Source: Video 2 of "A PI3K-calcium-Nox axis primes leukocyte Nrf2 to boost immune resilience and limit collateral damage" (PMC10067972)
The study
The authors study how macrophages in living Drosophila embryos cope with reactive oxygen species made when they engulf dying cells. They test the role of Nrf2, a redox-sensitive transcription factor that controls antioxidant genes, by knocking it down in macrophages with RNAi.

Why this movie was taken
It compares macrophages around a laser-made epithelial wound in two stage 15 embryos, mounted ventral side up: control (left, "Ctrl") and macrophage Nrf2 knockdown (right, "srp>Nrf2RNAi"). Macrophages are green (srp>GFP) with red nuclei (srp-H2A-mCherry); the epithelium is also green (E-cadherin-GFP). A white asterisk marks the wound. The paper treats round vacuoles in macrophage cell bodies as phagosomes. Each frame is a maximum projection, after a 3D Gaussian blur, of 15 planes 1 µm apart. There are 60 frames; the printed clock runs from 00:00:00 to 02:00:52, read here as h:min:s, so about 2 min per frame (the caption only says "minute"). The delay between wounding and the first frame is not stated. Scale bar 20 µm.

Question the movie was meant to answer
How do macrophages behave around an epithelial wound over time, and does this differ between control and Nrf2 knockdown macrophages?

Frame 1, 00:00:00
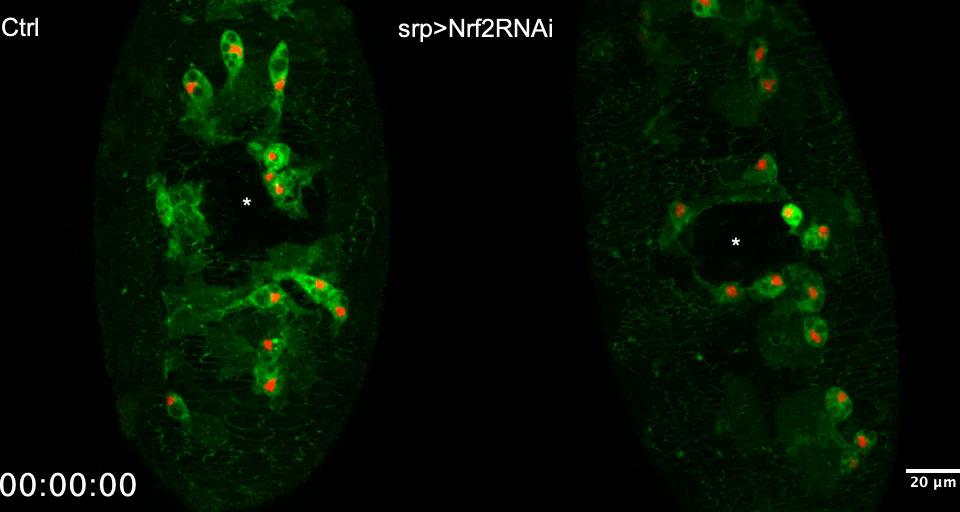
Drosophila macrophages (hemocytes) patrol beneath the embryo's ventral epithelium, crawling on broad, thin lamellipodia and clearing cells that die during development. A wound adds a competing task: in other work, damaged epithelium releases hydrogen peroxide and other cues that draw macrophages in to clear debris, while the epithelium closes the hole. Engulfment exposes macrophages to reactive oxygen species, and Nrf2 normally switches on antioxidant genes that limit the damage. The knockdown asks whether macrophages need that protection to keep migrating and working at a wound.

Both epithelia are already breached, leaving a dark gap in the E-cadherin-GFP layer, and macrophages already border both gaps, so recruitment may have begun, although the unknown delay and lack of a pre-wound view leave this open. Control macrophages look polarised: those on one side trail vacuole-filled bodies behind sheets and processes extended toward the wound, and others spread ruffled lamellae at its margin. Their large vacuoles, probably phagosomes, suggest earlier corpse uptake. Knockdown macrophages also ring the wound, but many have compact, rounded bodies with fainter lamellae; one at the edge is small, round and bright. This could reflect Nrf2 loss, but differences in wound, depth or individual embryo could also contribute.

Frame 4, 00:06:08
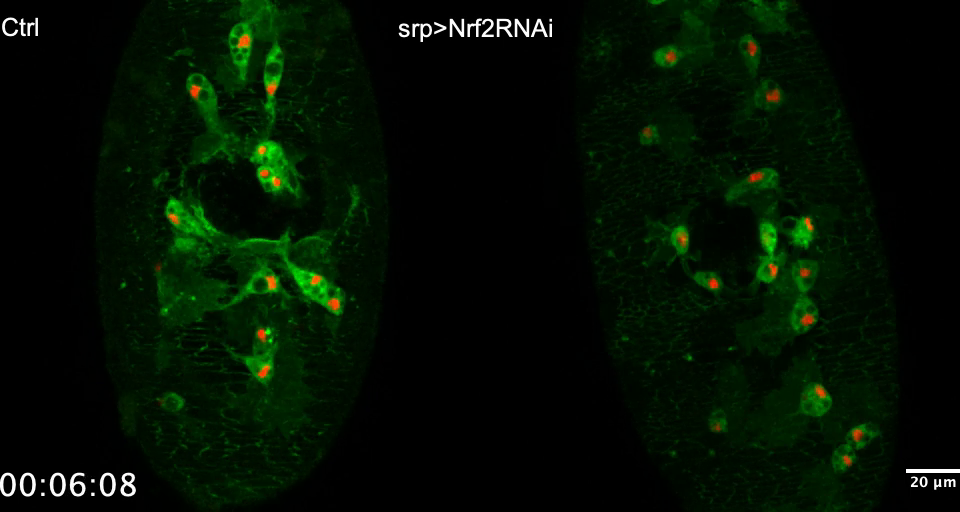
Macrophages in both embryos are now working along the wound margin, adjusting their protrusions more than arriving in large numbers. In the control, sheets facing the gap gather into bright arcs along its rim, one continuous with a vacuole-filled macrophage's process, while most cell bodies barely move. These cells are probably anchoring and probing at the edge, where debris and damage cues should be richest. E-cadherin-GFP shares the channel, so the epithelial rim may contribute to the arcs.

Knockdown macrophages are clearly still motile. The small, bright cell elongates and moves inward, its neighbour shifts along the margin to join it, and cells opposite send thin processes around the edge. The exposed gap narrows, though macrophages moving across it and epithelial closure could both explain this. Nuclei that appear farther away may be rising into the imaged depth. The earlier rounded look was therefore partly transient, and so far Nrf2 loss has not abolished edge migration.

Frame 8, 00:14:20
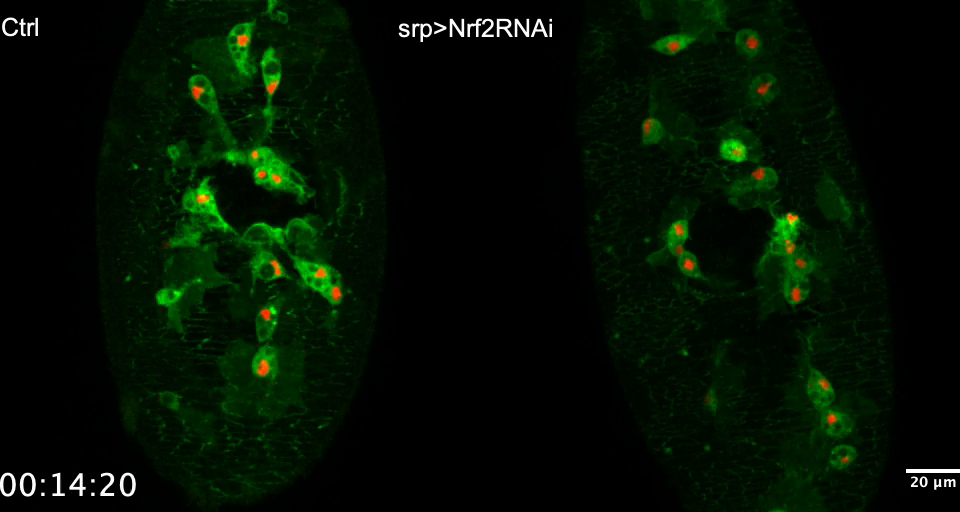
Macrophages in both embryos keep working the wound margin, but they differ in how long they stay. In the control, the cell beside the gap pulls its bright body inward behind a process along the rim, the vacuole-filled cluster opposite extends across the opening, and the rim arcs bulge into rounded lobes. The exposed gap shrinks, partly because macrophages cover it. Farther out, one macrophage spreads a broad, fairly even lamella, so not every cell is polarised toward the wound.

In the knockdown, the small, bright macrophage leaves, passing another cell and moving about 35 µm in 8 min, so it is clearly motile but not retained here. The gap widens again as it goes, so the earlier narrowing was mostly macrophage cover rather than closure. Others stay: neighbours bunch at the edge, where one loses a curved, cup-like process, possibly a phagocytic attempt, and a more distant cell elongates toward the wound, suggesting that it still senses wound cues.

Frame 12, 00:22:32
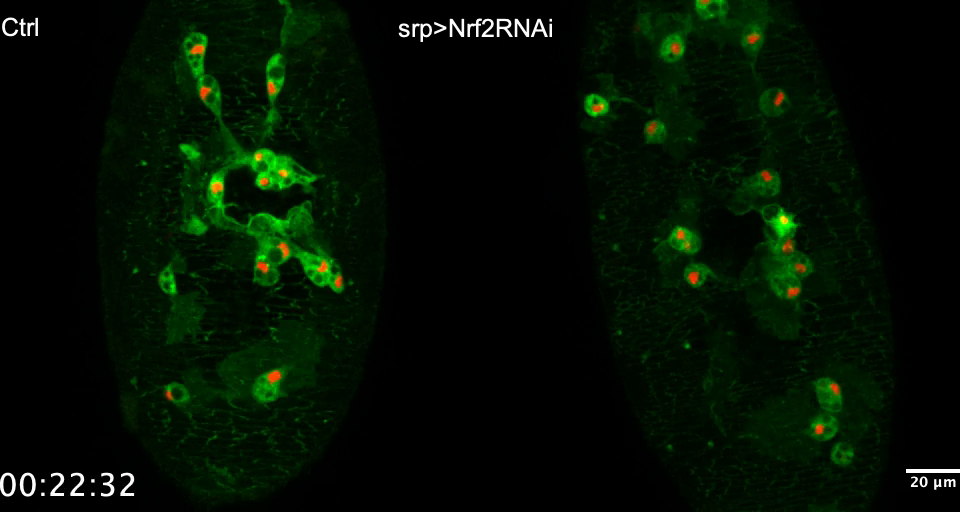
Wound recruitment in the control now shows as actual arrival, but macrophages respond individually. One behind the margin migrates steadily toward the wound, about 15 µm relative to the epithelium, and packs against a vacuole-filled neighbour. Farther out, one shifts its lamella to its wound-facing side, while another withdraws its wound-facing sheet and builds one on the opposite side, probably by moving Rac-driven actin assembly. The edge macrophage draws its body along the rim, and the opening shrinks a little further.

In the knockdown, a margin macrophage appears to engulf a corpse: its open, curved cup closes by about 00:18:26 into a thin-walled ring roughly 8 µm wide, and its body compacts as its GFP signal rises by about half. The authors' close-up of this wound labels the event corpse uptake, although no corpse marker is shown. The departed macrophage keeps going, covering about 55 µm. It meets another macrophage, then they separate with a thin process between them, resembling the contact repulsion known in these cells. The distant cell that had reached toward the wound retracts its process and rounds up without approaching. Nrf2 loss thus spares speed and cup formation here; weaker wound attraction remains only a possibility.

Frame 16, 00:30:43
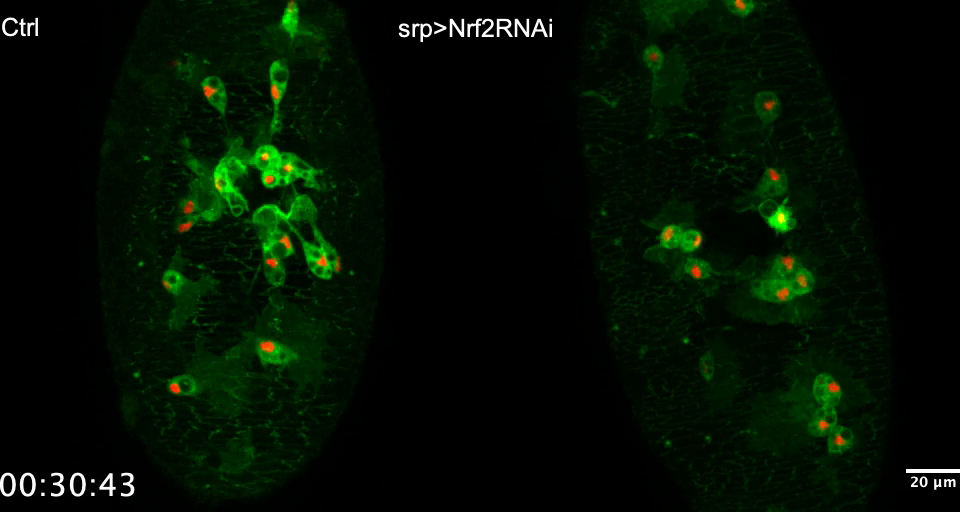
Control macrophages are reshaping their hold on the wound edge rather than simply accumulating. The edge macrophage sends out a looped, thin-walled process that bridges to the cluster opposite, then detaches it and folds it inward into rounded lobes. Because this arc moves with its cell, much of it is macrophage, not epithelial rim. The lobes could be phagocytic cups, but no uptake is visible. Two nuclei appear behind this margin under lamellae already there, so they may be rising into the imaged depth or arriving. The distant macrophage that had turned its lamella toward the wound now brings its body closer by about 9 µm relative to the epithelium, mostly within 4 min, then stalls.

Knockdown macrophages hold the margin but regroup: stacked cells separate side by side, while three others bunch together and leave the bright cell alone. That cell keeps its ring-shaped phagosome and stays small, spiky and intensely bright, but its nucleus is still one compact body. The roaming macrophage leaves view. An outlying anterior cell fades between frames, probably by sinking, while another farther anterior spreads a wound-facing sheet and edges in. Weaker recruitment remains possible, but there are few cells to judge from.

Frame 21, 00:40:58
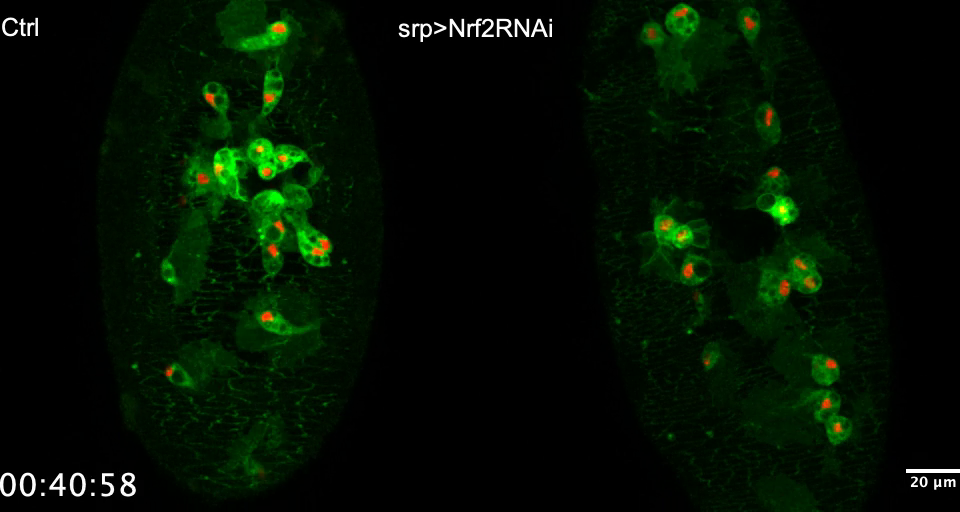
A knockdown macrophage at the wound now begins to look apoptotic. The bright cell that took up a corpse buds a small piece from its compact nucleus at about 00:34:49, and by 00:40:58 several specks of H2A-mCherry chromatin surround the main mass, while its body stays spiky and its phagosome persists. The authors' close-up marks this as nuclear fragmentation. It follows uptake and fits a cell poorly protected against oxidative damage, but no reporter here shows reactive oxygen species. Other knockdown macrophages still respond: two appear or advance from the anterior, one fully spread and vacuolated, though another retreats. The posterior trio's shift matches the epithelium, so it is drift. A second margin cell now shows a large vacuole, probably a phagosome, newly formed or turned into view. The gap stays open.

Control macrophages keep arriving, with whole nuclei. One waiting behind the edge macrophage moves up against it while its companion's nucleus fades, probably by sinking. A posterior macrophage advances roughly 8 µm relative to the epithelium behind a wound-facing lamella. At the margin, a vacuole-filled cell shortens its long process and draws its body inward, while a thin-walled lobe collapses into a dense mass, by contraction or ruffling; no particle is seen being internalised.

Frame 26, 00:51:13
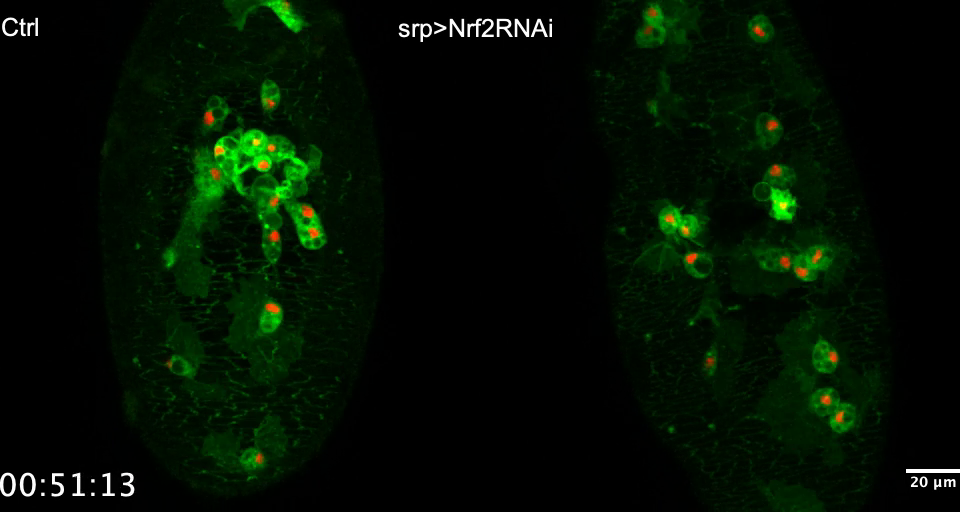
Macrophages at the control wound pack more tightly, and their protrusions now divide the opening into small dark pockets. One behind the edge macrophage presses against it, mostly within the first 4 min, and a pale sheet links this pair to an outlying body, though which cell owns it is unclear. The vacuole-filled cluster elongates toward the wound, its leading nucleus advancing about 12 µm. The dense mass beside it gives way to a thin-walled lobe, favouring reversible ruffling over completed uptake. Recruitment remains selective: an anterior macrophage edges closer, another leaves view, and the posterior one retracts its tail without advancing.

In the knockdown, the bright cell keeps a broken nucleus, a main mass with satellite specks, so fragmentation is lasting rather than a passing fold. Its body stays whole beside its phagosome. Living neighbours still converge locally: one moves about 6 µm toward the wound relative to the epithelium, then lines up with two others along the posterior margin. A large vacuole persists in another margin cell, supporting a phagosome. The gap remains more exposed than in control, and the posterior trio only drifts with the tissue. Nrf2 loss still permits short-range movement; weaker long-range recruitment remains possible.

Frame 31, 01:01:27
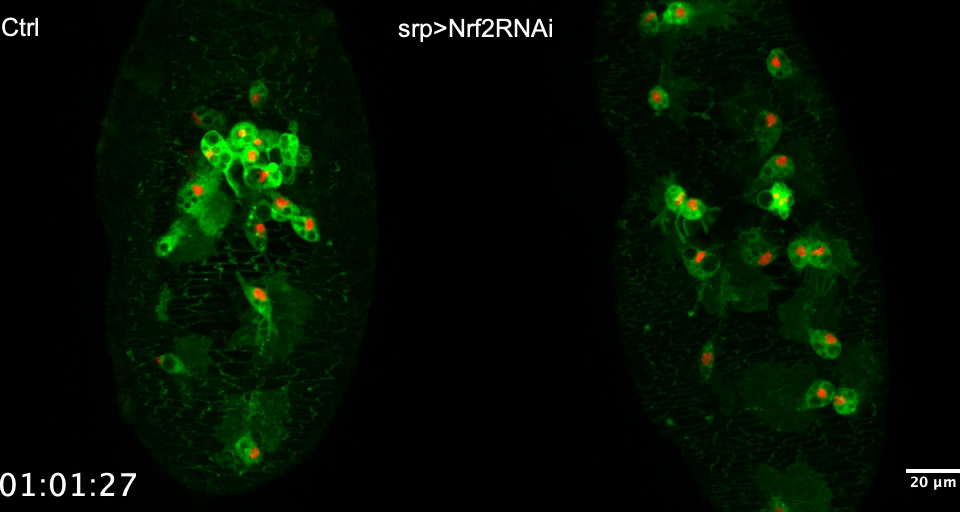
Macrophages in the control wound now trade places: some enter while another backs off. One just behind the margin moves its nucleus about 7 µm into the opening, mostly in the last 4 min. The leading cell of a vacuole-filled pair pulls ahead in a roughly 6 µm burst, while its partner stays put. On the other side, a vacuolated macrophage withdraws about 9 µm from the edge and spreads a fresh lamella outward. The "outlying body" it shares a sheet with shows no nucleus and may be its own extension. The stalled posterior macrophage turns from round to spindle-shaped, with a tapered wound-facing process and a folded sheet behind, as if repolarising, though it barely advances.

In the knockdown, death and recruitment proceed side by side. The bright cell's nucleus breaks further, from one main mass with specks into about four pieces, while its body remains whole. An anterior macrophage migrates roughly 15 µm toward the wound, mostly in the last 6 min, further weakening the case for failed long-range attraction. One margin cell leaves its line and spreads about 8 µm into the gap; a neighbouring pair shifts anteriorly, with thin curved processes still reaching back. The gap stays more exposed than in control.

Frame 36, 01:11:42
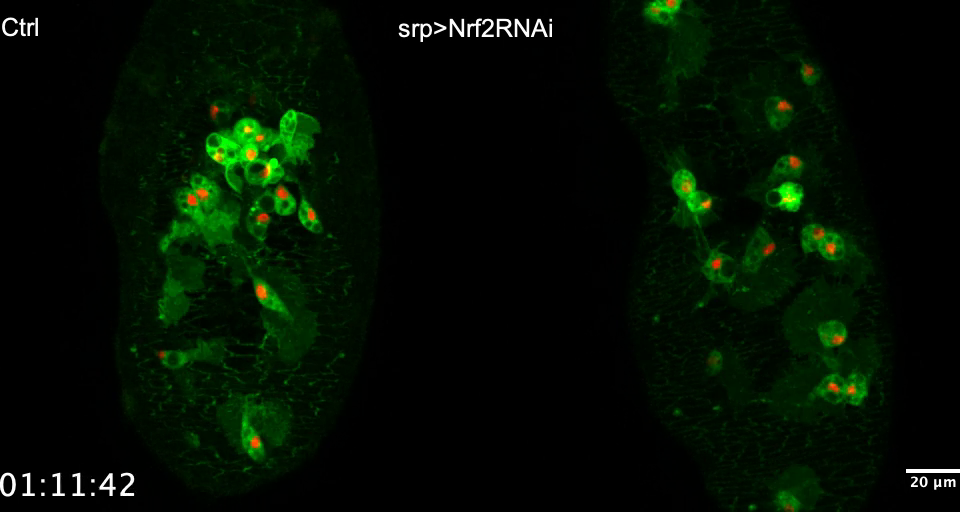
Macrophages at the control wound mostly reshape in place, while outlying ones reorient toward it. A second nucleus appears beside the vacuolated cell at the lateral margin; with no visible approach, it probably rose from below the imaged depth. The nucleus-free "outlying body" dwindles as a ruffled sheet spreads beyond it, favouring a cell extension over a separate cell. Opposite, the withdrawing macrophage fans out an outward lamella, again suggesting departure. The most posterior macrophage turns from round to spindle-shaped, with a wound-facing process, but advances only about 3 µm.

Knockdown macrophages also hold the margin. One elongates within 2 min into a spindle tapering into the gap, still able to polarise. A neighbouring pair lines up end to end, tethered to the vacuolated cell by a process that thickens and thins, probably under tension as they separate. That cell's large vacuole persists, consistent with slow phagosome processing. An anterior macrophage vanishes between frames, probably by changing depth, and the shared rightward shift of others is embryo drift. The gap stays open.

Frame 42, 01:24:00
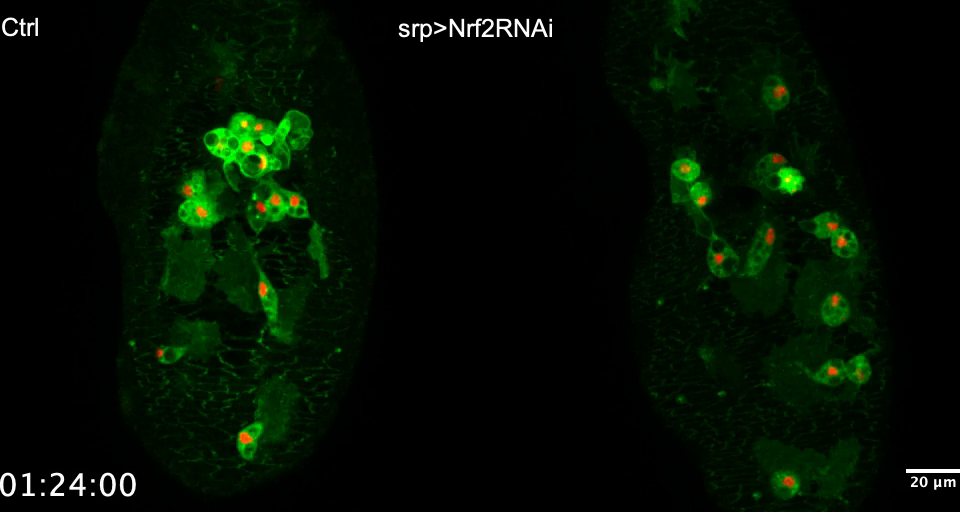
Macrophages at the control wound keep consolidating. The spindle-shaped cell on the lateral side first stays put while its tail lengthens, then pulls its nucleus about 7 µm toward the wound, mostly within 2 min, and packs beside two others, leaving a thin sheet behind. Probably the rear adhesions held until contraction brought the body forward. In the main cluster, one nucleus is bent into a crescent around a large vacuole, supporting a true phagosome over a folded lobe. Opposite, two paired nuclei separate, and the most posterior cell rounds up late as its wound-facing process shortens, so its polarity was transient.

Knockdown macrophages mostly hold position: their shared anterior shift, about 5 µm, matches epithelial landmarks and is drift. An exception lies beside the bright cell, whose nucleus stays in several pieces: a neighbouring macrophage closes against it and its phagosome. This could be an attempt to clear a dying cell, though overlap hides whether it engulfs anything. A neighbour briefly extends a thin process into the gap, and the tether persists. A faint posterior cell fades, probably sinking. The gap is now a small dark pocket between the margin cells.

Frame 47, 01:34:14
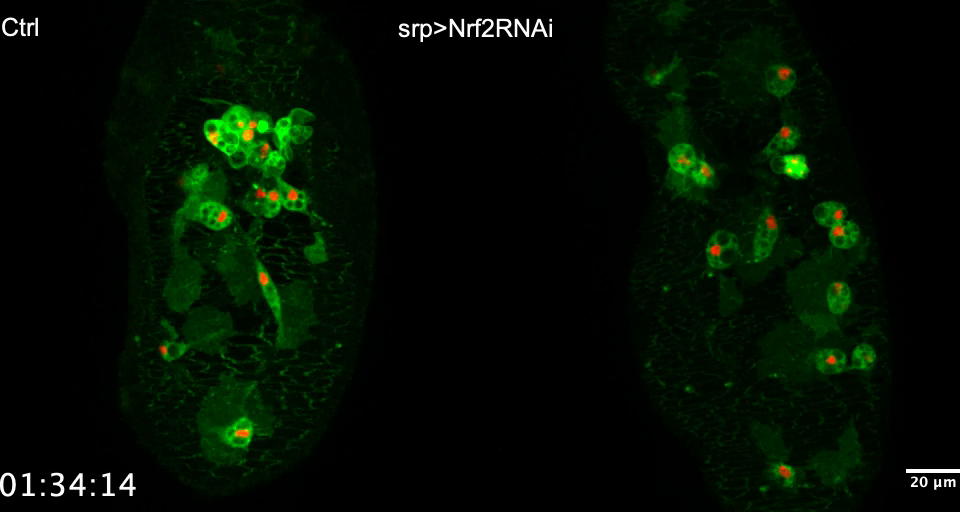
Control macrophages are now packing into the wound cluster and remodelling it rather than recruiting new cells. The vacuolated lateral macrophage moves its nucleus about 7 µm inward, mostly within 4 min, as its partner's nucleus dims, probably sinking or being covered. In the main cluster, the crescent nucleus relaxes and vacuoles rearrange late, while the large thin-walled lobe collapses into smaller ones. The most posterior macrophage now spreads an even lamella all round: losing polarity has not stopped it spreading.

In the knockdown, the tether thins and is gone by about 6 min. The lower cell of the pair draws roughly 6 µm closer to its partner, while the vacuolated cell only drifts and rounds, suggesting detachment rather than elastic recoil. The macrophage pressed against the bright cell pulls away as a spindle, leaving that cell and its phagosome behind, so it was not cleared. The bright cell's chromatin now lies in about five separate pieces, stronger evidence for apoptosis, and its corpse-filled vacuole has not been digested away. An anterior macrophage surfaces, then fades. The exposed gap is reduced to a small, dim pocket.

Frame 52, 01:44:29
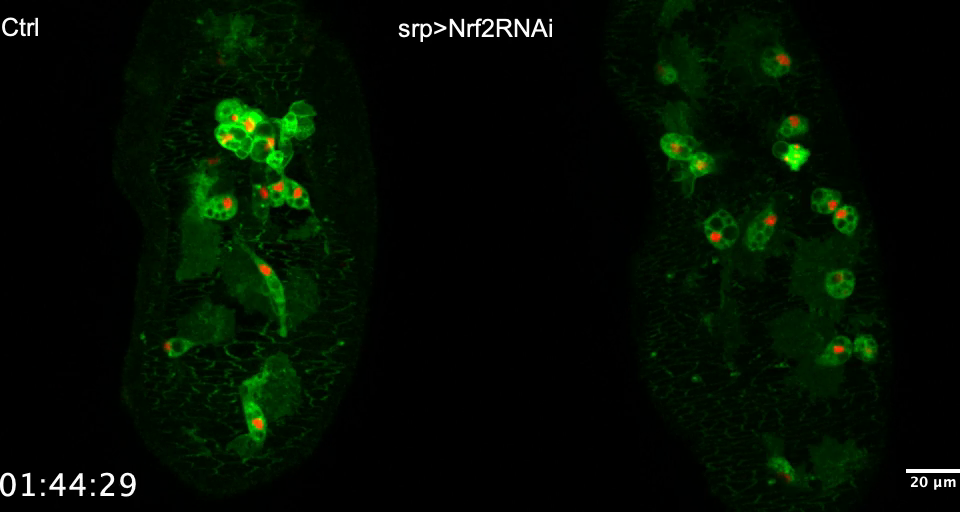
Control macrophages at the wound are tightening their cluster, while the most posterior one repolarises. Its nucleus shifts roughly 6 µm, mostly sideways and within 4 min, as the round cell becomes a spindle. Its even lamella is redistributed to the wound-facing side, and a thick ruffled fold forms between body and sheet. Actin assembly has probably been biased toward one front, but the body then stalls, so polarity does not yet mean travel. In the main cluster, the outermost cell edges inward by about 5 µm while its vacuoles persist. Beside the wound, a lamella with no visible nucleus retracts within 4 min and a faint sheet later spreads there, probably from a cell body below the imaged depth.

Knockdown macrophages mostly drift anteriorly together. The spindle near the bright cell rounds up beside it. The bright cell's chromatin pieces spread apart through the cytoplasm, although the body has not split into fragments, as if apoptosis has stalled or is unfolding slowly, with no neighbour removing the cell. An edge pair fans out short processes, and large vacuoles persist in several cells. Two nuclei surface briefly, then fade. The dim pocket no longer has a clear rim, so the movie cannot show whether it is still open.

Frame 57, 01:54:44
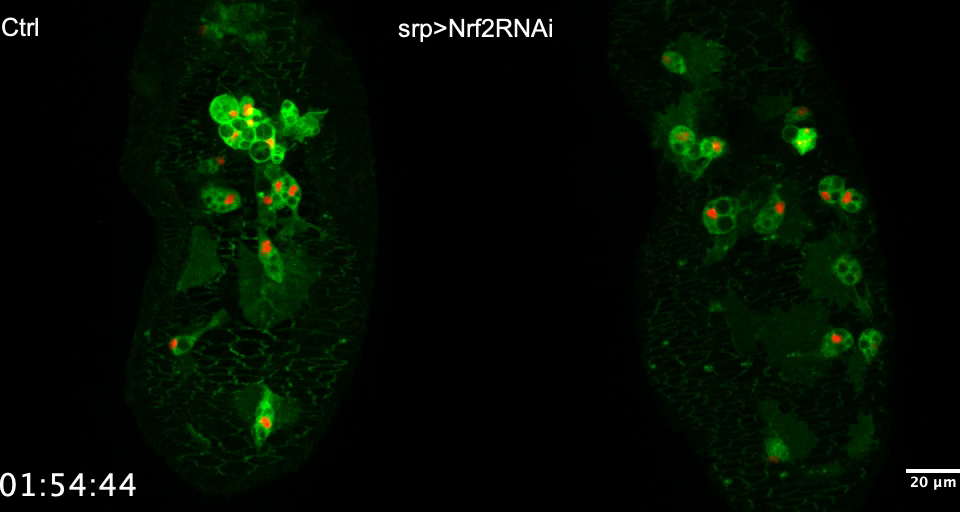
A central control macrophage shows spreading and travel as separate steps. Its sheet first fans out beside the bowed, elongated body, whose tail shortens mostly afterward, and the nucleus then advances roughly 8 µm toward the wound, chiefly within 4 min. Rear release and actomyosin contraction probably pull the body forward once new adhesions hold. A small lateral macrophage exchanges its broad lamella for a narrow, flared process pointing toward the midline and wound but barely moves, and the most posterior one loses much of its sheet, so its renewed polarity again fails to become travel. Beside the cluster, the lateral group extends a long rear process, then withdraws it and packs tighter.

Knockdown macrophages share an anterior shift of about 5 µm, mostly drift. The edge pair turns its short processes into thin-walled loops, without visible uptake. In two vacuolated cells, nuclei shift within stationary bodies, probably as phagosomes rearrange. The bright cell keeps its body and phagosome but not its nucleus, which stays in several pieces. One anterior macrophage sinks as another surfaces. Between the margin cells only a dim, ill-defined patch remains of the gap.

